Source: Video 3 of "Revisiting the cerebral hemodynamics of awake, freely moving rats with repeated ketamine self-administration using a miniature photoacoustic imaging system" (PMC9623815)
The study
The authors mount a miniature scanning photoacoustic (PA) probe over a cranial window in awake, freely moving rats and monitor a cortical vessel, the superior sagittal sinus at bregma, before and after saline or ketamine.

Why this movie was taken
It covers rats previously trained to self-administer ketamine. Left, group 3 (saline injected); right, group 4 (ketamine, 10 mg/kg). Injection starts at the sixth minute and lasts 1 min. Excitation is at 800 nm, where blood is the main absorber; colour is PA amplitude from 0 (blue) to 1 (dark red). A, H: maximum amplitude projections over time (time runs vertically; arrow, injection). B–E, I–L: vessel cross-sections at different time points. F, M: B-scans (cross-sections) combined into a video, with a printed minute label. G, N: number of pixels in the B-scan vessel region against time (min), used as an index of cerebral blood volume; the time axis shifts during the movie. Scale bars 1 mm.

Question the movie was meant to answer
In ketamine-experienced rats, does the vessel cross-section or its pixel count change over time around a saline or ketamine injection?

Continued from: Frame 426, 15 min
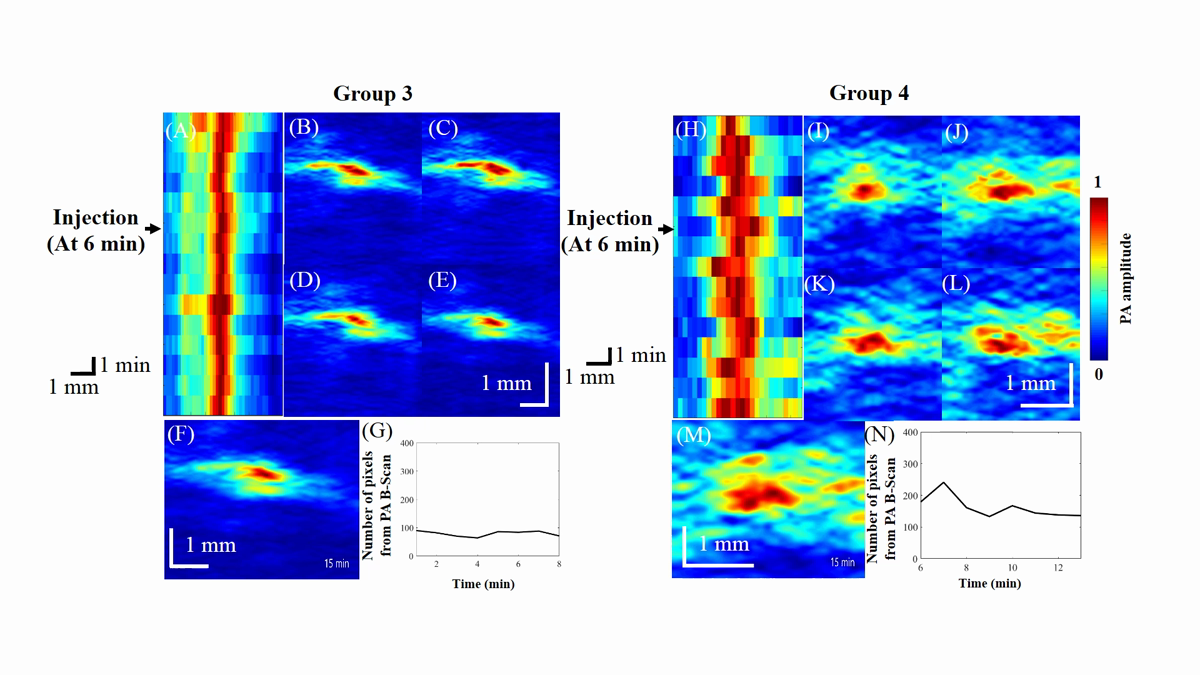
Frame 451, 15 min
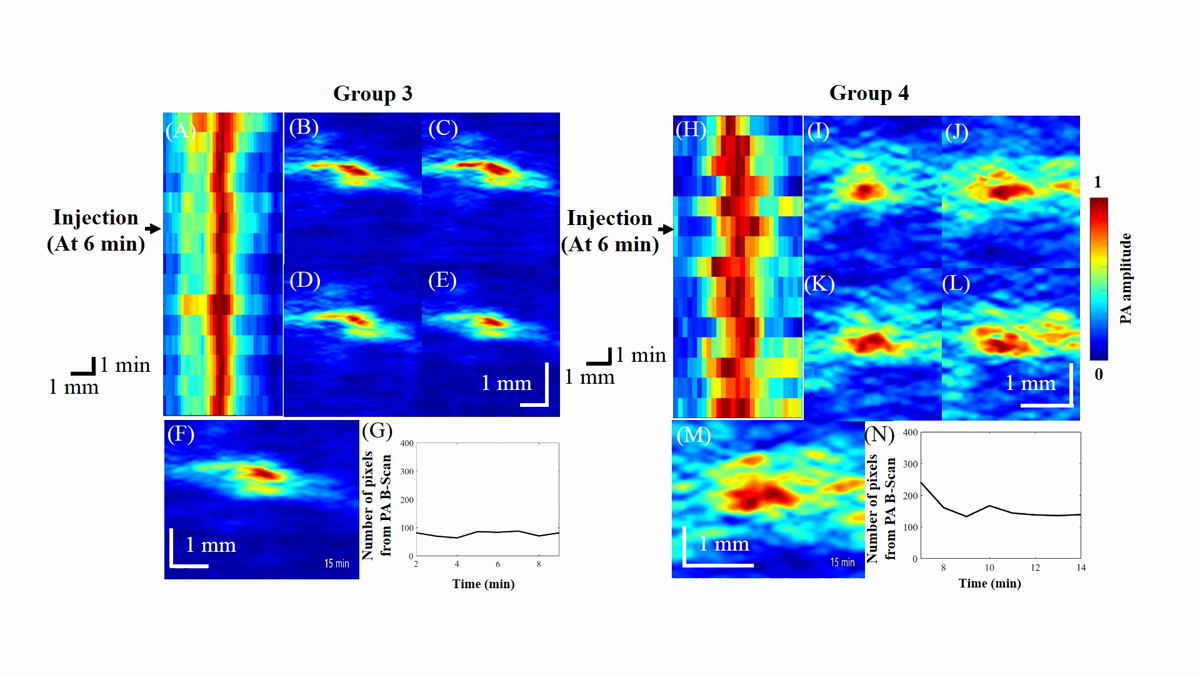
Neither sinus visibly changes: both live cross-sections still show the minute-15 sample. The counts only replay known values, reaching about 80 at minute 9 in the saline rat and 139 at minute 14 in the ketamine rat, so there is no new vascular response.

The two traces do show that the ketamine rat's count is the higher one at every minute plotted for both animals, including before injection (about 100 against 65 at minute 4, 139 against 75 at minute 14). That offset therefore cannot be credited to ketamine. It probably reflects a different vessel section, or a noisier surround that adds pixels to the count.

Only each rat's change from its own baseline is informative, and the ketamine baseline rests on minutes 4 and 5, which already differ by about 40 pixels. A late count of 139 matches minute 5 but exceeds minute 4, so a modest lasting rise in venous blood cannot be ruled out, although nothing here requires one.

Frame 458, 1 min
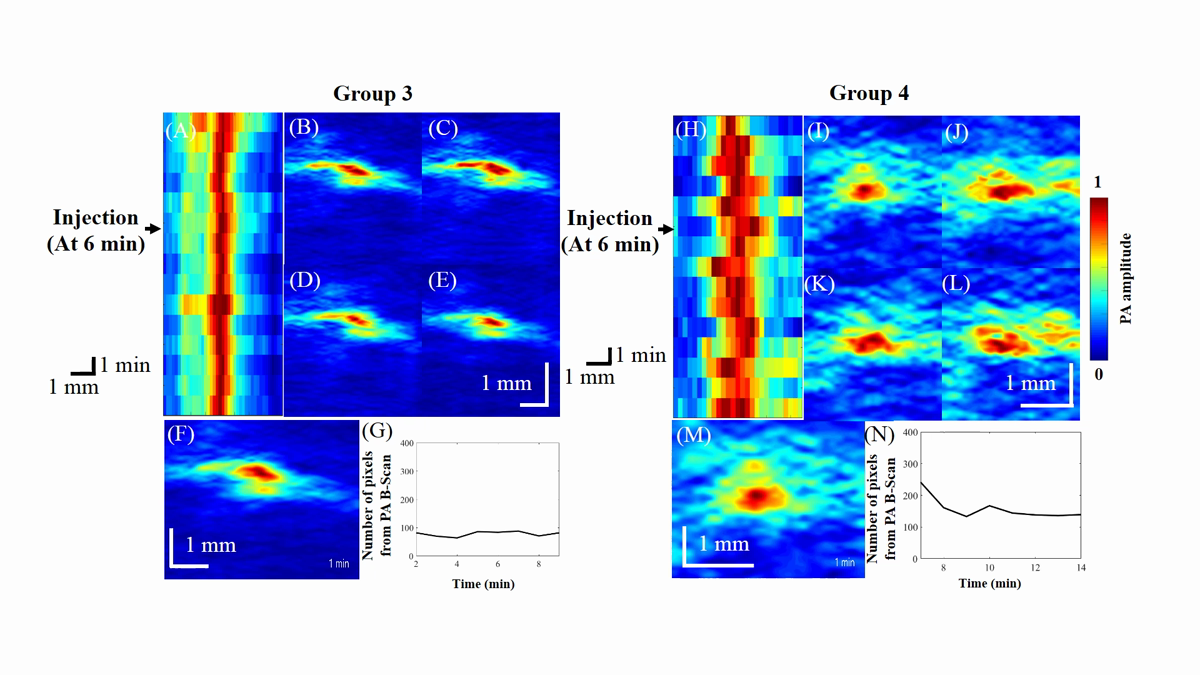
The recording has restarted at minute 1, so the ketamine rat's sudden return to a compact core is not the sinus emptying. It does, however, put the start and end of the session side by side.

The saline rat's sinus ends much as it began, with a similar core, deeper lobe and lateral extension, which fits stable venous filling around saline. The ketamine rat's sinus ends broader and more lobed, with stronger separate patches above and to one side. That could reflect lasting passive venous distension. However, its core had already broadened at minutes 2 and 4, before the drug, and it was a single core again at minute 14, so ordinary fluctuation or a shifted imaging plane explains the difference as well.

A weak patch already lies above the core at minute 1, so the one seen late is probably a fixed neighbouring vein sampled more strongly, rather than a newly filled one. Neither count advances, so blood volume at these two endpoints cannot be compared.

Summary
The superior sagittal sinus drains cortical veins, so its blood content depends on upstream flow and downstream venous pressure, and its wall probably widens mostly passively. At 800 nm, the signal follows haemoglobin content, but each cross-section appears scaled to its own peak, so it shows shape rather than amount. In the saline rat, the sinus kept a compact core, a deeper lobe and a side extension that strengthened and faded. Its count wandered between about 65 and 100 pixels, with lows near minutes 4, 8 and 13 and a high at minutes 10–11. In the ketamine rat, the section matched the saline rat's size at minute 1 but more than doubled by minute 4, before any drug. Its count climbed from about 100 at minute 4 to 180 at minute 6, as injection began, and peaked near 240 at minute 7. It fell to about 133 at minute 9, rebounded to 167 at minute 10, and held near 136–139 from minutes 12 to 14. Side branches kept appearing and disappearing through minute 15. The final return to minute 1 is a replay, not a physiological recovery.

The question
Partly answered. Both cross-sections and counts change over time, but not clearly because of the injection. Saline produced no response beyond pre-injection fluctuation: its count fell from about 88 to 72 between minutes 7 and 8, less than the spontaneous fall between minutes 1 and 4. Ketamine coincided with a brief peak at minute 7, but the rise began before injection and had largely subsided by minute 9. Sections as large as the one at minute 7 also occurred at minutes 4 and 13, with counts of only about 100 and 136, so the images do not independently confirm the peak. Sustained filling is not evident, unlike the rise of over 50 minutes after the same intravenous dose in other awake rats (PMC10828511), though an unsettled baseline leaves a modest rise possible. In the study's companion movie, the group 1 saline rat's count jumped from about 53 to 121 within one minute before injection, while the group 2 ketamine rat stayed at about 105–150 with no minute-7 peak. One rat per group prevents any claim of tolerance.

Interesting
1. The ketamine rat's count rose before injection. Trained rats may show conditioned arousal to drug-associated cues, which would raise cortical flow or venous pressure. Confidence is low, because movement or handling could do the same, and an untreated awake rat's count ranged from 58 to 148 in earlier work with a similar head-mounted system (PMC8615926). Test by recording longer baselines with cues but no drug, in trained and naive rats, alongside heart rate, arterial pressure and movement.

2. The saline rat's count dipped roughly every 4–5 minutes without needing a drug. Slow changes in arousal, posture or breathing could alter venous filling. Confidence is low, with three dips and one sample per minute. The saline time projection cannot help, because several of its rows are repeats. Test with faster, longer imaging plus EEG, respiration and head tracking.

3. Side branches came and went in both rats, sometimes with little change in count, as at minute 13 in the ketamine rat. This probably reflects fixed tributaries crossing a moving imaging plane; confidence is moderate. The ketamine time projection also disagrees with the live sections at minutes 4, 6, 7 and 11. Brief venous filling remains possible. Test by volumetric imaging registered to a vessel map, on a fixed amplitude scale, with head-restrained controls and separate counts for the sinus and its branches.

